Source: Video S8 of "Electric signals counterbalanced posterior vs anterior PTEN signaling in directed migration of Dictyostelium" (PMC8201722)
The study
The authors apply direct current electric fields to developed Dictyostelium cells (starved, then pulsed with cAMP) of different genotypes, film them, and test what the phosphatase PTEN and related proteins do in the response to the field.

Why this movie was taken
It is the latrunculin A condition of the myosin II series; other movies show myosin II-GFP without the drug, after washout and in pten-null cells. Latrunculin A blocks actin polymerization. Cells express myosin II-GFP (grey/white; brighter means more myosin II-GFP), apparently in a wild-type background. Single panel, one fluorescence channel. The printed + and - mark anode (left) and cathode (right); the arrow points from anode to cathode. The matching figure gives 30 V/cm, probably the same here. Methods state one image every 20 s; no clock or scale bar is seen in the two frames checked, many file frames are repeats, and the field's start time is not given.

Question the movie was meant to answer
With actin polymerization blocked, where is myosin II-GFP in cells exposed to an electric field, and does its distribution change over time?

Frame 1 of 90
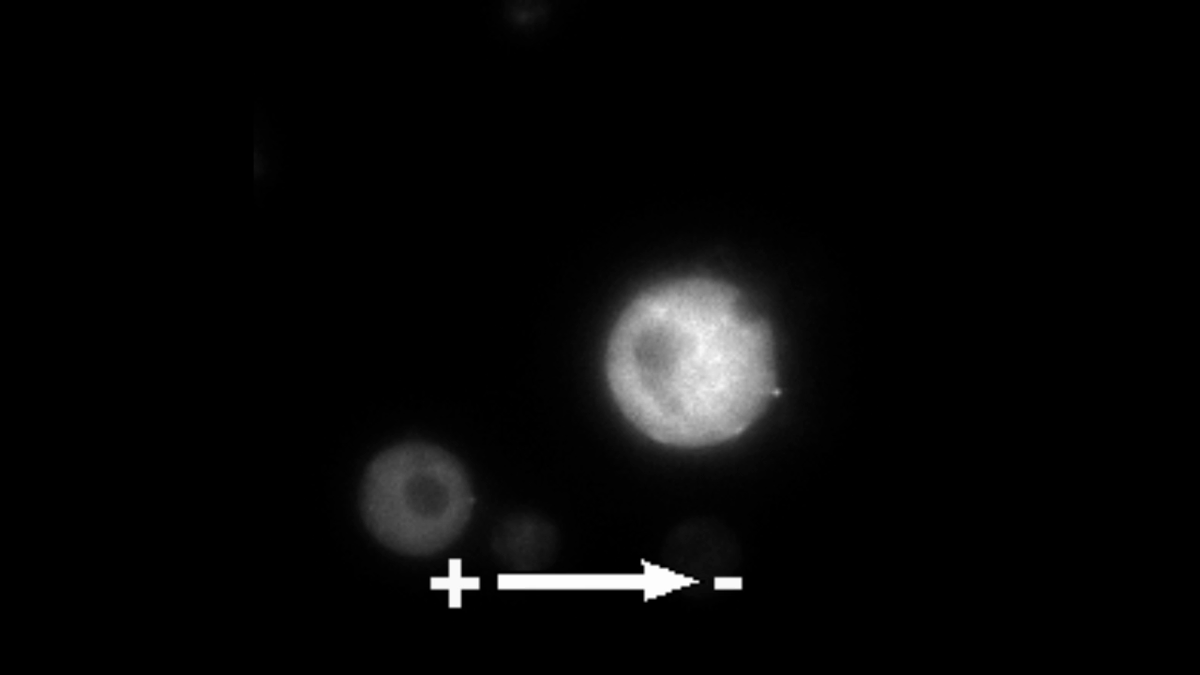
These developed Dictyostelium cells normally crawl by dividing labour between two ends: actin polymerization pushes the front out, while myosin II assembles into bipolar filaments on the rear and side cortex, pulls on actin there and retracts the tail. Myosin II cycles between this cortical pool and a soluble cytoplasmic one, with heavy-chain phosphorylation favouring disassembly (PMC523230). Latrunculin A sequesters actin monomers, so the filaments that myosin II binds are lost. The experiment asks whether an electric field can still polarize myosin II without that scaffold or cell movement.

The cells are now round and lack pseudopods, as expected when F-actin is depleted. Most myosin II-GFP is spread through the cytoplasm, with no continuous cortical band or rear crescent. It is excluded from a round compartment in the dimmer cell, probably the nucleus, and from an irregular region in the brighter one, perhaps nucleus plus vacuoles. The brighter cell also has a myosin-free notch in its upper cathode-facing margin, which could be a vacuole, or membrane lifted off the cytoplasm. The brightness difference between cells probably reflects expression level and focus.

One exception stands out: each of the two clear cells carries a small myosin II spot at its cathode-facing edge, and the brighter cell has a faint short streak nearby. These could be residual filament clusters on the cortex. Because the field's start time is unknown, one frame cannot show whether the field placed them there.

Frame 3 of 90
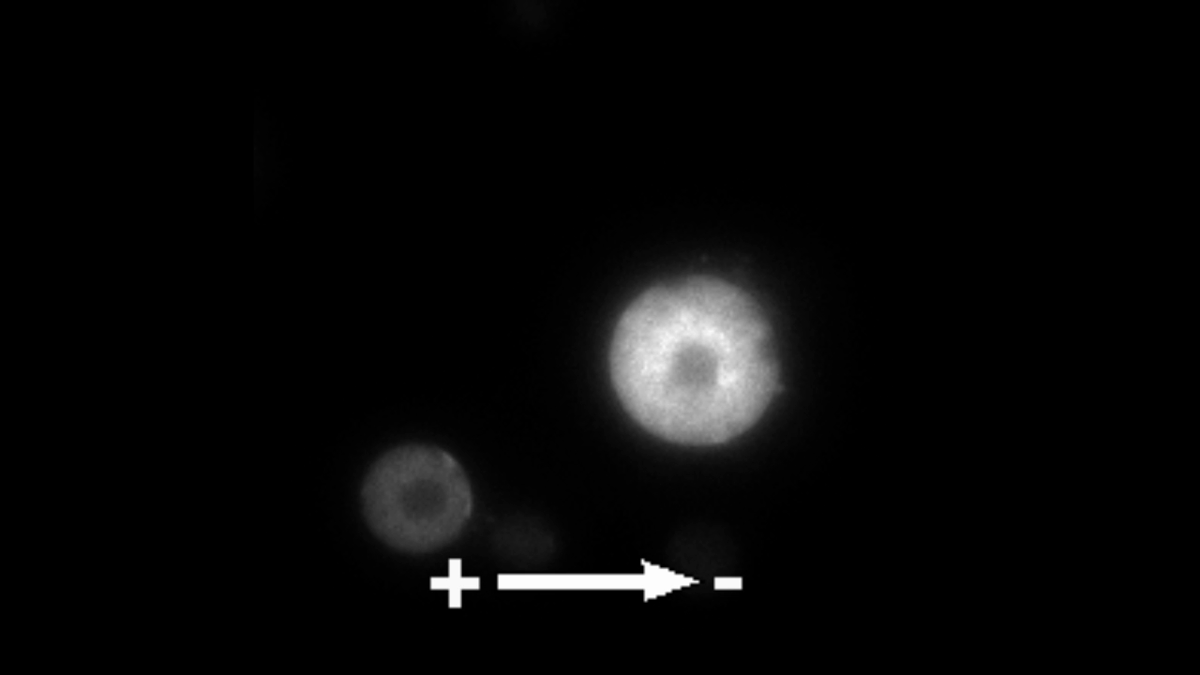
In the dimmer cell, myosin II now sits at the cortex in two short, thin arcs hugging the cathode-facing edge, one at the side and one higher up, in place of its single spot. Arcs that follow the membrane suggest filaments or small clusters held at the cortex, perhaps on residual actin; a single image cannot show whether they will last. This is the side that would normally become the front of a cathode-migrating cell, where myosin II is usually sparse, so the pattern is not a simple rear crescent.

The brighter cell does not share this change. Its edge spot has faded almost completely and its myosin II stays cytoplasmic, so one cell's arcs cannot yet establish a field response. Its myosin-free compartment is now round and central, probably the nucleus, and the notch in its outline is nearly gone. With little cortical actin to anchor it, the cell may have rolled or its contents shifted; a focus change or vacuole discharge could contribute.

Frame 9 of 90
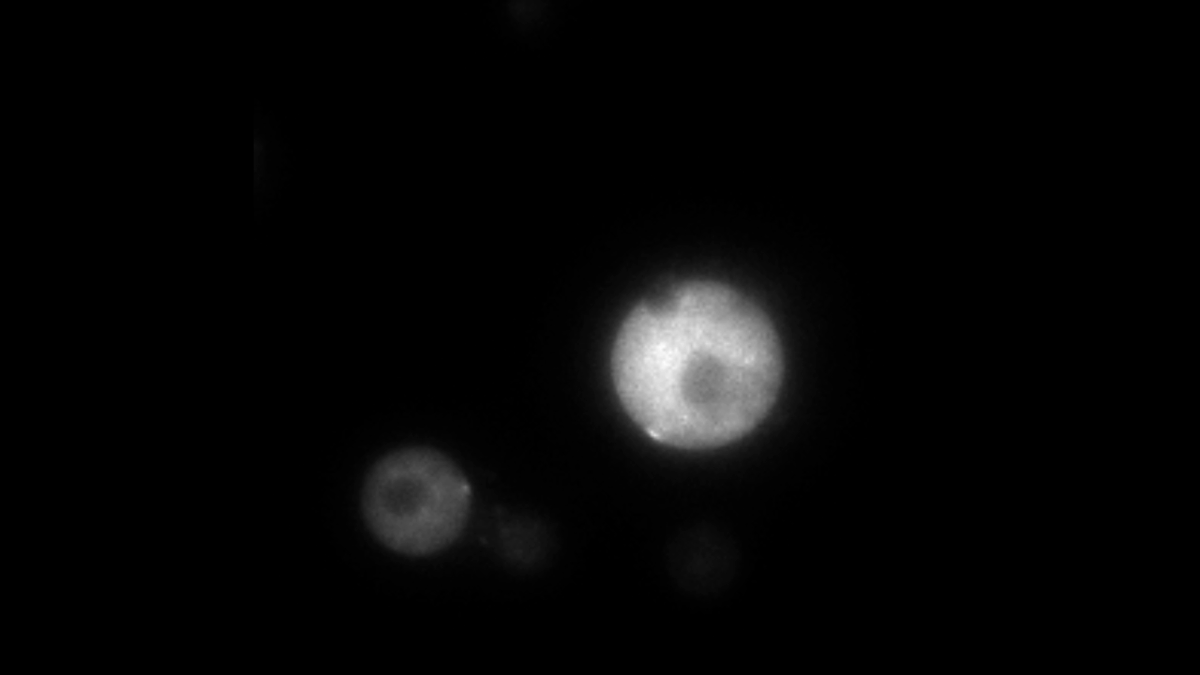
Myosin II forms small, short-lived patches at the cortex without building a polarized band. In the brighter cell, a patch appeared on the upper anode-facing edge, brightened, then vanished, while a streak now sits on the lower anode-facing edge. In the dimmer cell, the cathode-side arcs disappeared, small spots arose along the top, and now one spot lies toward the cathode. Patches probably reflect local filament assembly on residual actin, followed by disassembly or movement out of focus; most myosin II remains cytoplasmic. At the 20 s image spacing given in the methods, a patch lasts well under a minute.

A myosin-free notch opened beside the site of the brighter cell's patch. This could be a contractile vacuole swelling beneath the membrane, or local cortical retraction. The probable nuclei shifted in opposite directions, arguing against a shared field-driven displacement.

The polarity labels are absent here, but that is not evidence that the field is off: in the companion movie without the drug the same labels blink out while myosin II stays at the anode-facing rear.

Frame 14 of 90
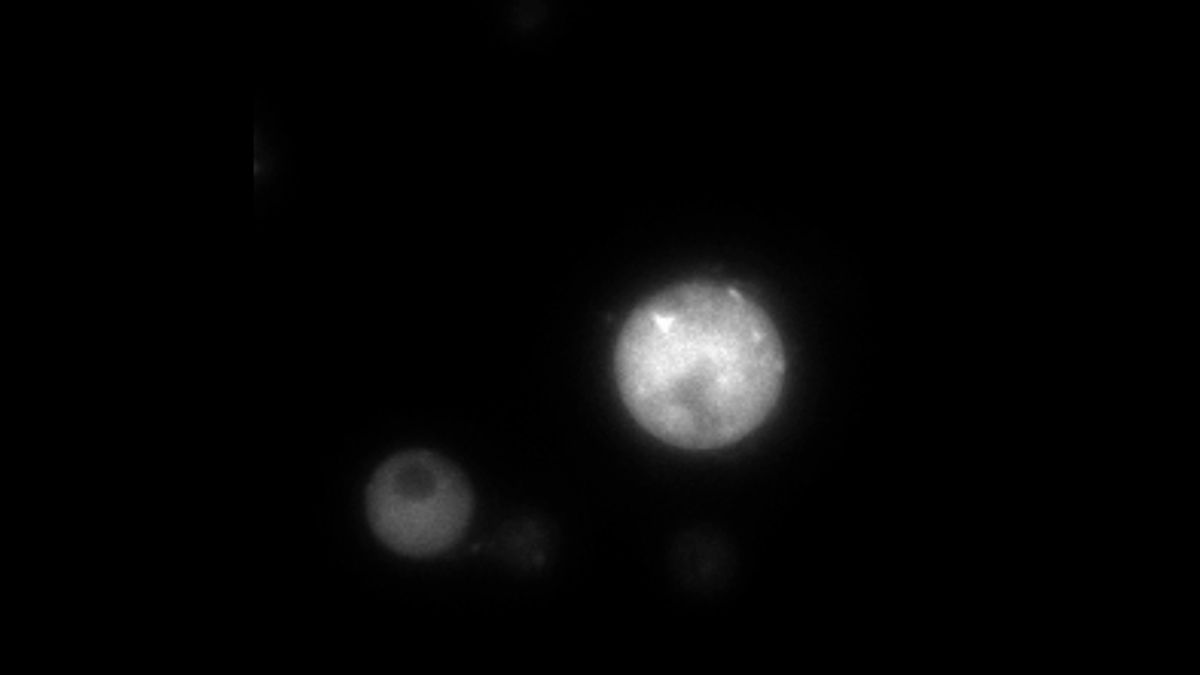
Myosin II keeps gathering into local clusters, and one in the brighter cell now grows much larger than the earlier specks. The myosin-free notch on its upper anode-facing side closes, a small cluster appears just inside the edge near that site, and it then enlarges into a compact, angular patch. Local filament assembly or merging of smaller clusters on residual actin could produce this. If the notch was a contractile vacuole, its emptying would fit the closure, but a link to the patch is only a guess. The patch may lie on the cell's upper or lower surface rather than inside it.

The lower streak was next seen farther toward the cathode along the edge, then was lost, while smaller clusters appeared on the upper cathode-facing side. The dimmer cell's spot reappeared near the top, then vanished, leaving its myosin II diffuse. Its probable nucleus moved to the top edge. Clusters on both sides of one cell and none in the other still show no shared polarity.

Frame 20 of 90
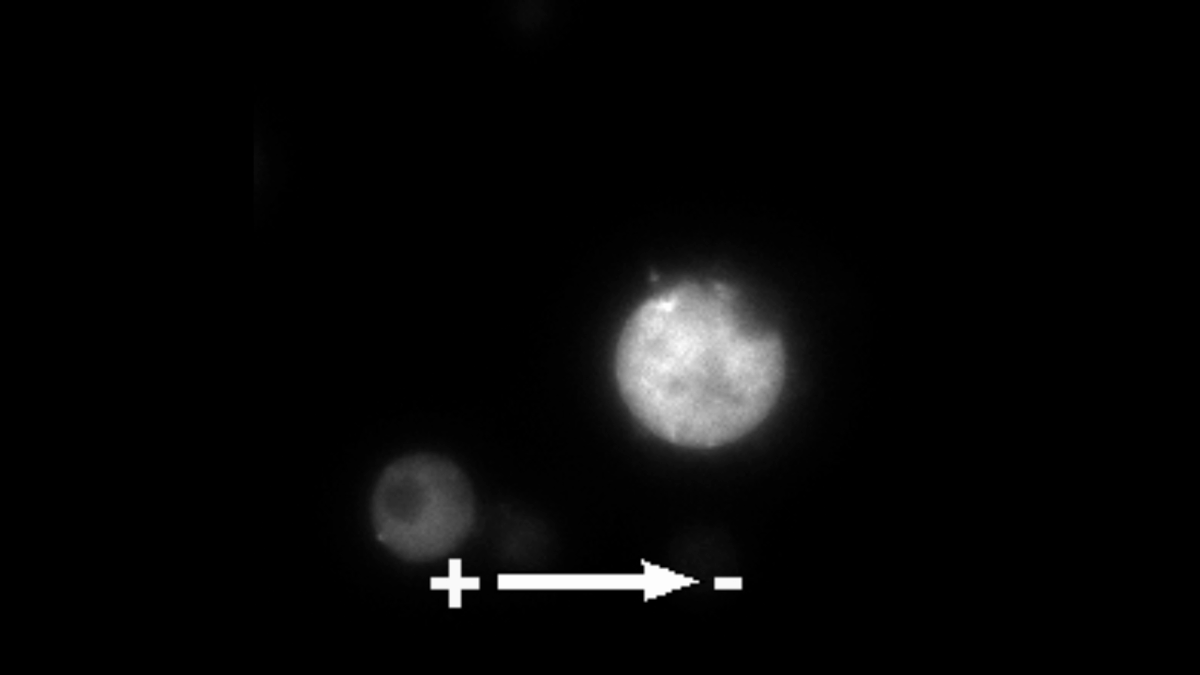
Myosin II stays mostly cytoplasmic, and the brighter cell's margin reorganizes locally. Its large anode-side cluster persists and broadens, then appears as a smaller, irregular patch at the upper edge, so it outlasts the earlier specks. Myosin II meanwhile thins along the top and upper cathode-facing side, and a deep notch opens there. Small spots lie along or just beyond the cell's former outline, so some myosin II may remain on membrane or residual cortex overlying a myosin-free space. A swollen vacuole, a bleb-like separation of cortex from membrane, or local retraction could explain this; the cytoplasm's growing mottling may reflect vacuoles. In crawling Dictyostelium, myosin II clusters are found near gaps in the cortex where blebs start (PMC9037949), which would fit clusters beside a notch.

The dimmer cell's probable nucleus shifts toward the anode, and one tiny spot appears at its lower anode-facing edge.

Both cells now carry anode-side myosin II, but as a persisting patch in one and a single new speck in the other, not a rear crescent. A notch like the brighter cell's opened earlier on its anode side, so field-driven polarity remains unproven.

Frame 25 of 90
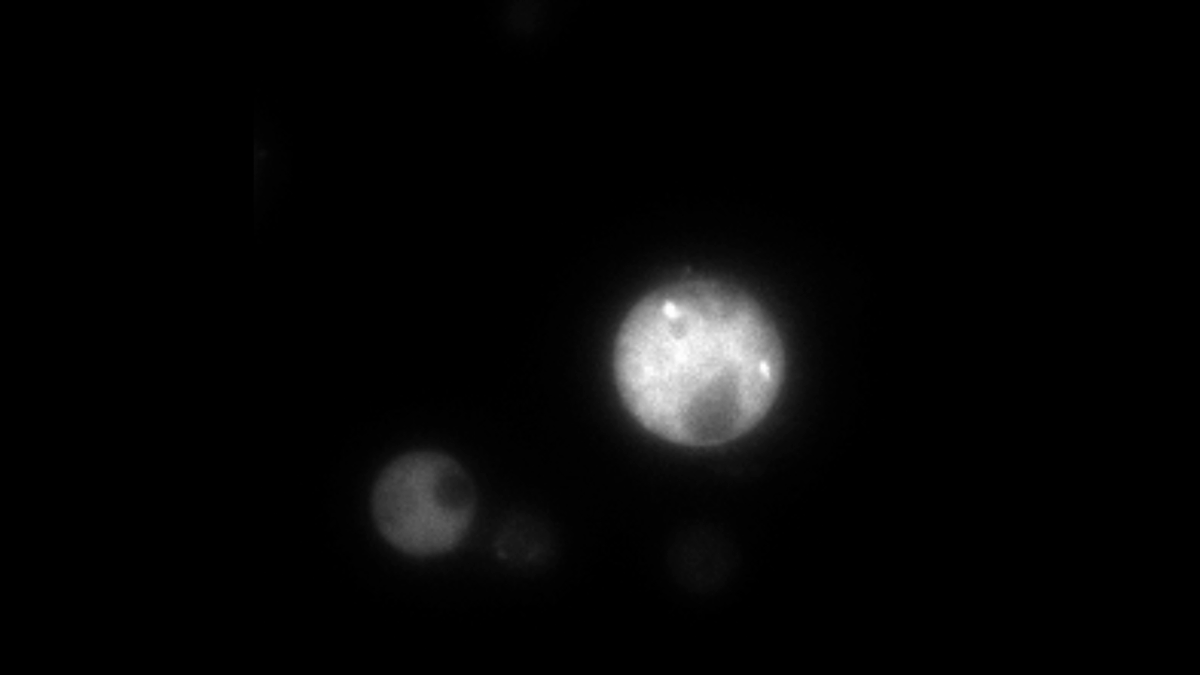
Both cells refill myosin-free indentations, while myosin II condenses into compact clusters rather than a polarized band. The brighter cell's notch is still deep midway, then fills and restores a round outline. The dimmer cell opens a similar notch on its upper cathode-facing side, then loses it. Opening and closing within about one 20 s image suits contractile vacuoles filling and emptying, or blebs refilling with cytoplasm. For a time the notches shared a cathode-facing side, a hint of field influence, but two cells and the earlier anode-side notch make this weak.

In the brighter cell, the irregular anode-side patch tightens into a dense spot beside a small, probable vacuole, and a second cluster appears near the cathode-facing edge. Opposed clusters argue against one-sided recruitment. The dimmer cell's spot disappears.

The brighter cell's probable nucleus reappears and moves to the lower edge. The dimmer cell's dark compartment is now cathode-side, just below where its notch was: a vacuole or enclosed pocket may have replaced the nucleus in view, or the nucleus may have crossed over. A faint neighbour's newly resolved specks suggest some focus change. The dimmer cell's outline has also narrowed by almost a tenth since the start, through shrinkage or a change in the plane at which it is seen.

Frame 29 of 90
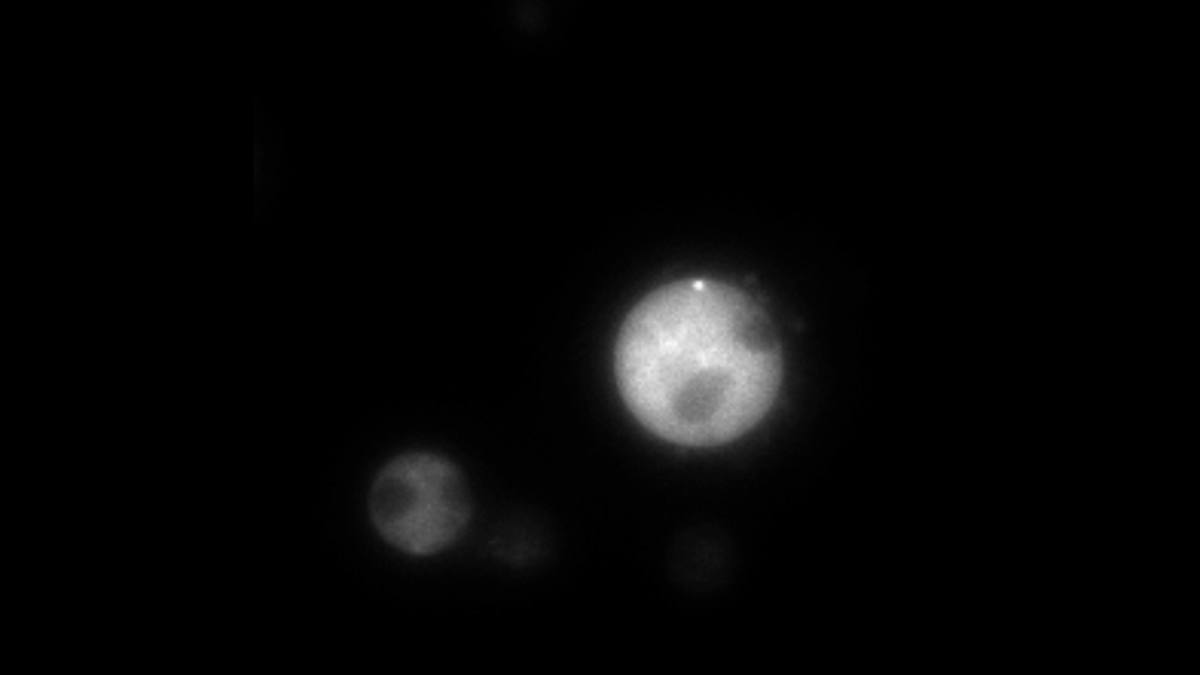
Myosin II keeps redistributing into brief, local clusters without settling on one side of the cell. In the brighter cell, the cathode-edge cluster vanishes as a streak forms near the anode-facing edge. That streak also disappears, leaving one compact spot at the top, perpendicular to the field axis. The upper cluster may have slid there and condensed, or dispersed while another assembled on residual cortex.

The brighter cell briefly develops indentations at its top and upper cathode-facing side. The top one fills while the other remains as a dark pocket. Faint myosin II specks lie beyond both sites in turn, which favours myosin-poor blebs carrying cortical remnants somewhat over vacuoles alone.

The dimmer cell again has a dark compartment on its anode side, so the earlier cathode-side compartment could have been a vacuole; cell rotation remains possible. A small spot appears at its lower edge, giving the two cells no shared polarity.

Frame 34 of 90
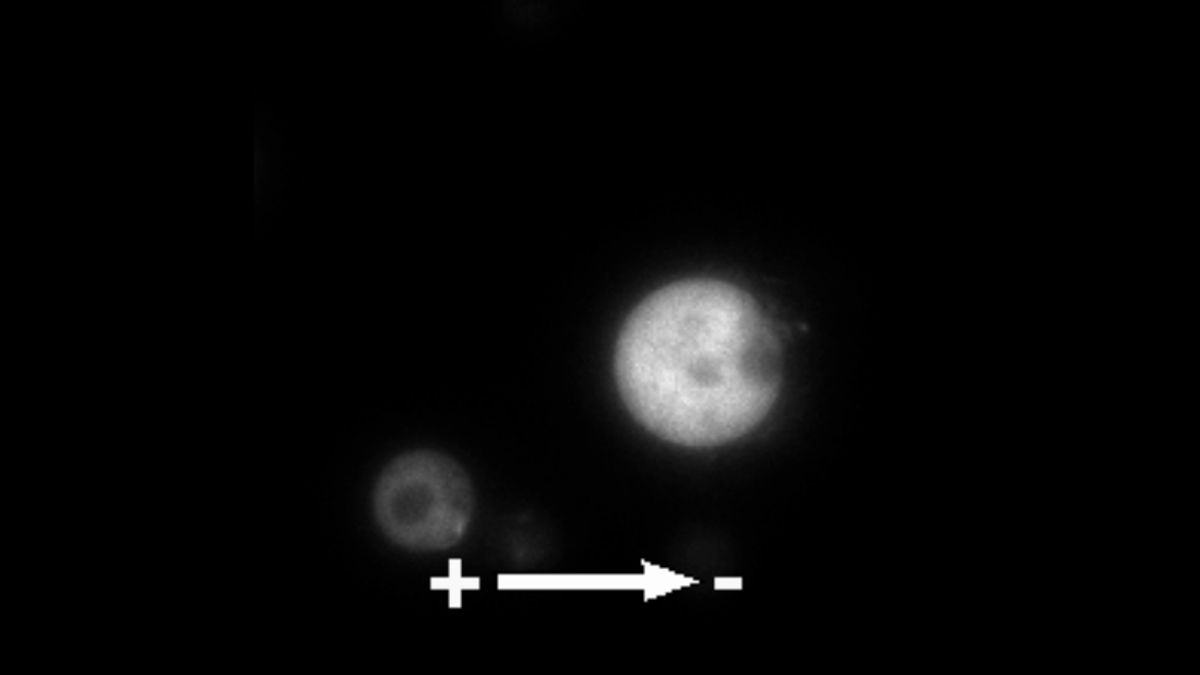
Myosin II continues to lose old clusters and form new ones without a lasting cell-wide polarity. The brighter cell's compact top spot is gone by midway, by filament disassembly or movement out of focus, leaving its myosin II almost wholly cytoplasmic. In the dimmer cell, the small lower-edge spot gives way to a faint trace, then a brighter streak appears at the lower cathode-facing edge. Neither cell now shows anode-side enrichment, weakening the idea that the field gathers myosin II there.

The brighter cell's cathode-side pocket deepens, then shifts down toward the cathode. Faint signal now fills it out to the round outline, while specks lie farther out, making a vacuole at least as plausible as the bleb I favoured; the specks may be on membrane remnants. The dimmer cell also briefly opens a notch on its upper cathode-facing side, so the two cells again disturb the same side at the same time.

The brighter cell's probable nucleus gives way to a small central dim area, likely through rotation or focus change. The dimmer cell's moves inward.

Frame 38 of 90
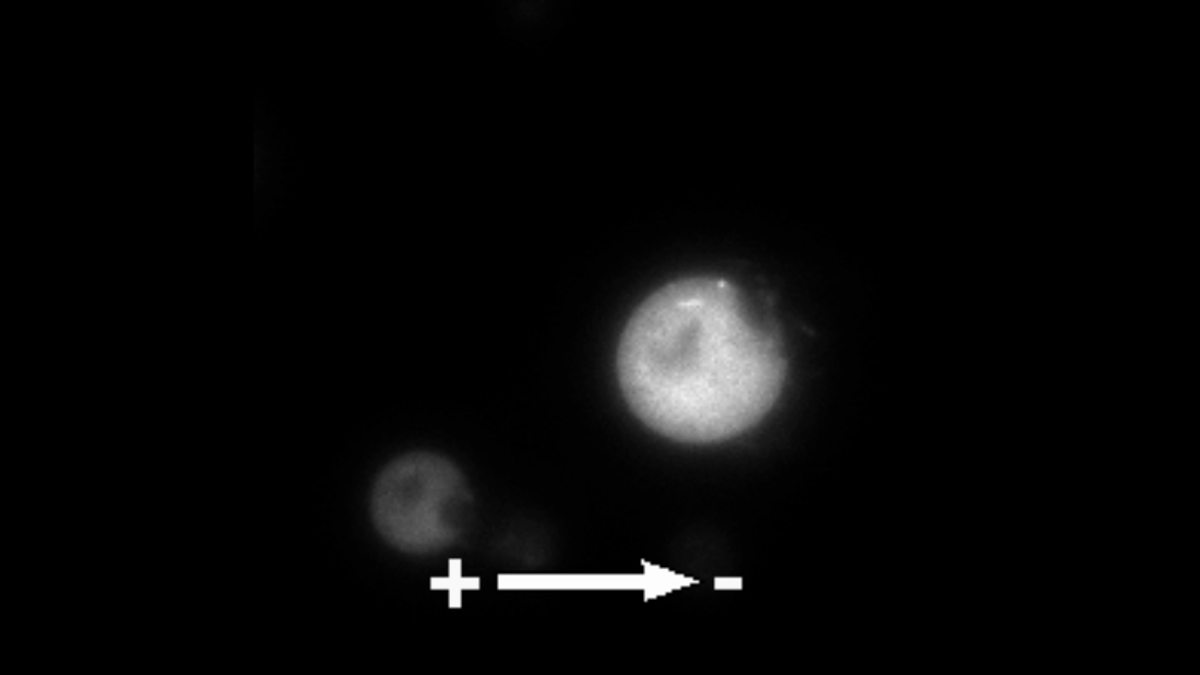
Myosin II assembles new clusters near the brighter cell's top while staying mostly cytoplasmic. A streak first appears on the top edge. Then a compact spot lies farther toward the cathode along that edge, and a short streak sits inside the outline. The first cluster may have split or slid, or new ones may have formed as it dispersed; the inner streak could lie on the upper or lower surface. These sites are mostly perpendicular to the field axis.

Both cells now have cathode-facing pockets. The brighter cell's older pocket shifts upward and opens toward its margin, with specks still beyond it. The dimmer cell's new notch opens beside its edge cluster, which becomes a spot on the notch's lip and then disappears. Clusters bordering pockets in both cells could mark residual cortex at a bleb or a vacuole's edge. The brighter cell's pocket has now stayed on the cathode-facing side through several images and the dimmer cell's notches keep returning there, so a field influence on pocket position is becoming more plausible, though two cells without a reversed field cannot settle it.

The dimmer cell's probable nucleus shifts up and fades, likely moving partly out of focus.

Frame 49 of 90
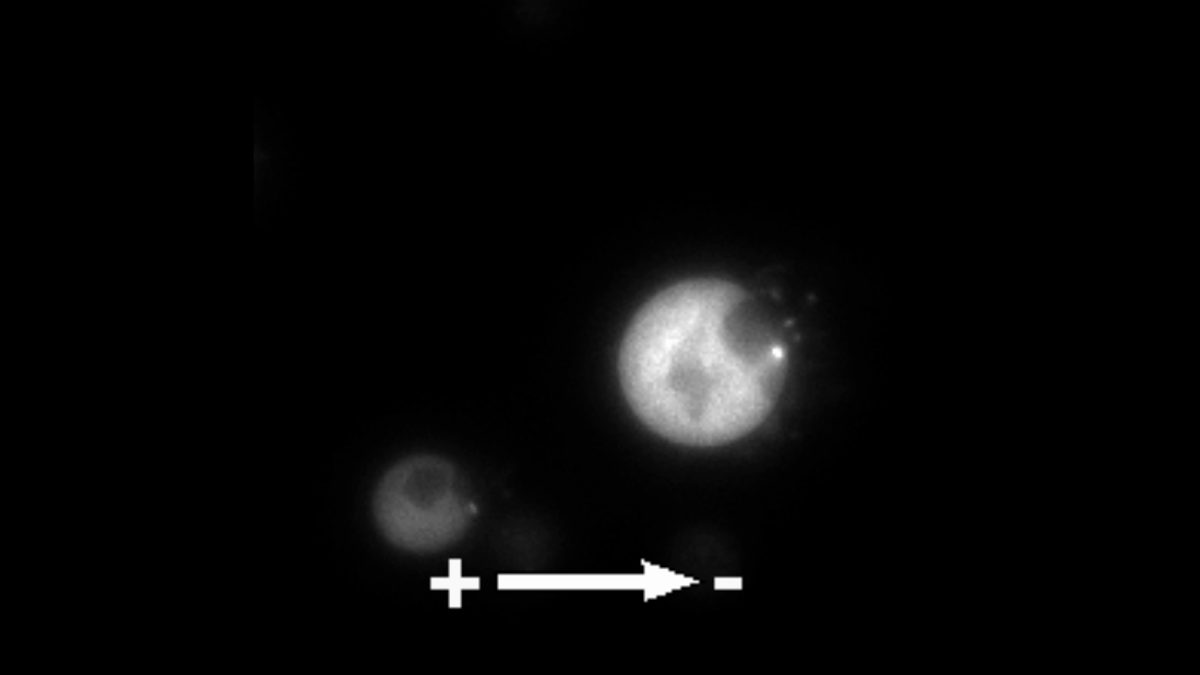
Myosin II now clusters at the rim of the brighter cell's pocket, moving from one lip to the other. The spot on the upper lip persists at first, while the inner streak rounds into a spot and fades. The upper spot is then lost, and a faint cluster appears on the lower, cathode-facing lip, grows into a bright streak and condenses to a dense spot. New assembly there is more likely than sliding, since the first spot is gone before the second brightens.

The pocket ends rounder and deeper, with several specks strung along and beyond its outer edge. That fits cortical remnants on a bleb, though a vacuole is not excluded.

The dimmer cell's notch closes, a brief spot appears at its top, another cathode-side notch opens and recedes, and a small cathode-edge spot follows.

Both cells thus carry cathode-side clusters, opposite the usual rear, and in both the clusters sit where pockets have just been open. Most myosin II stays cytoplasmic, so cluster placement probably follows local disturbance of the cortex. If the field acts here, it more likely does so through where pockets open than by recruiting myosin II directly.

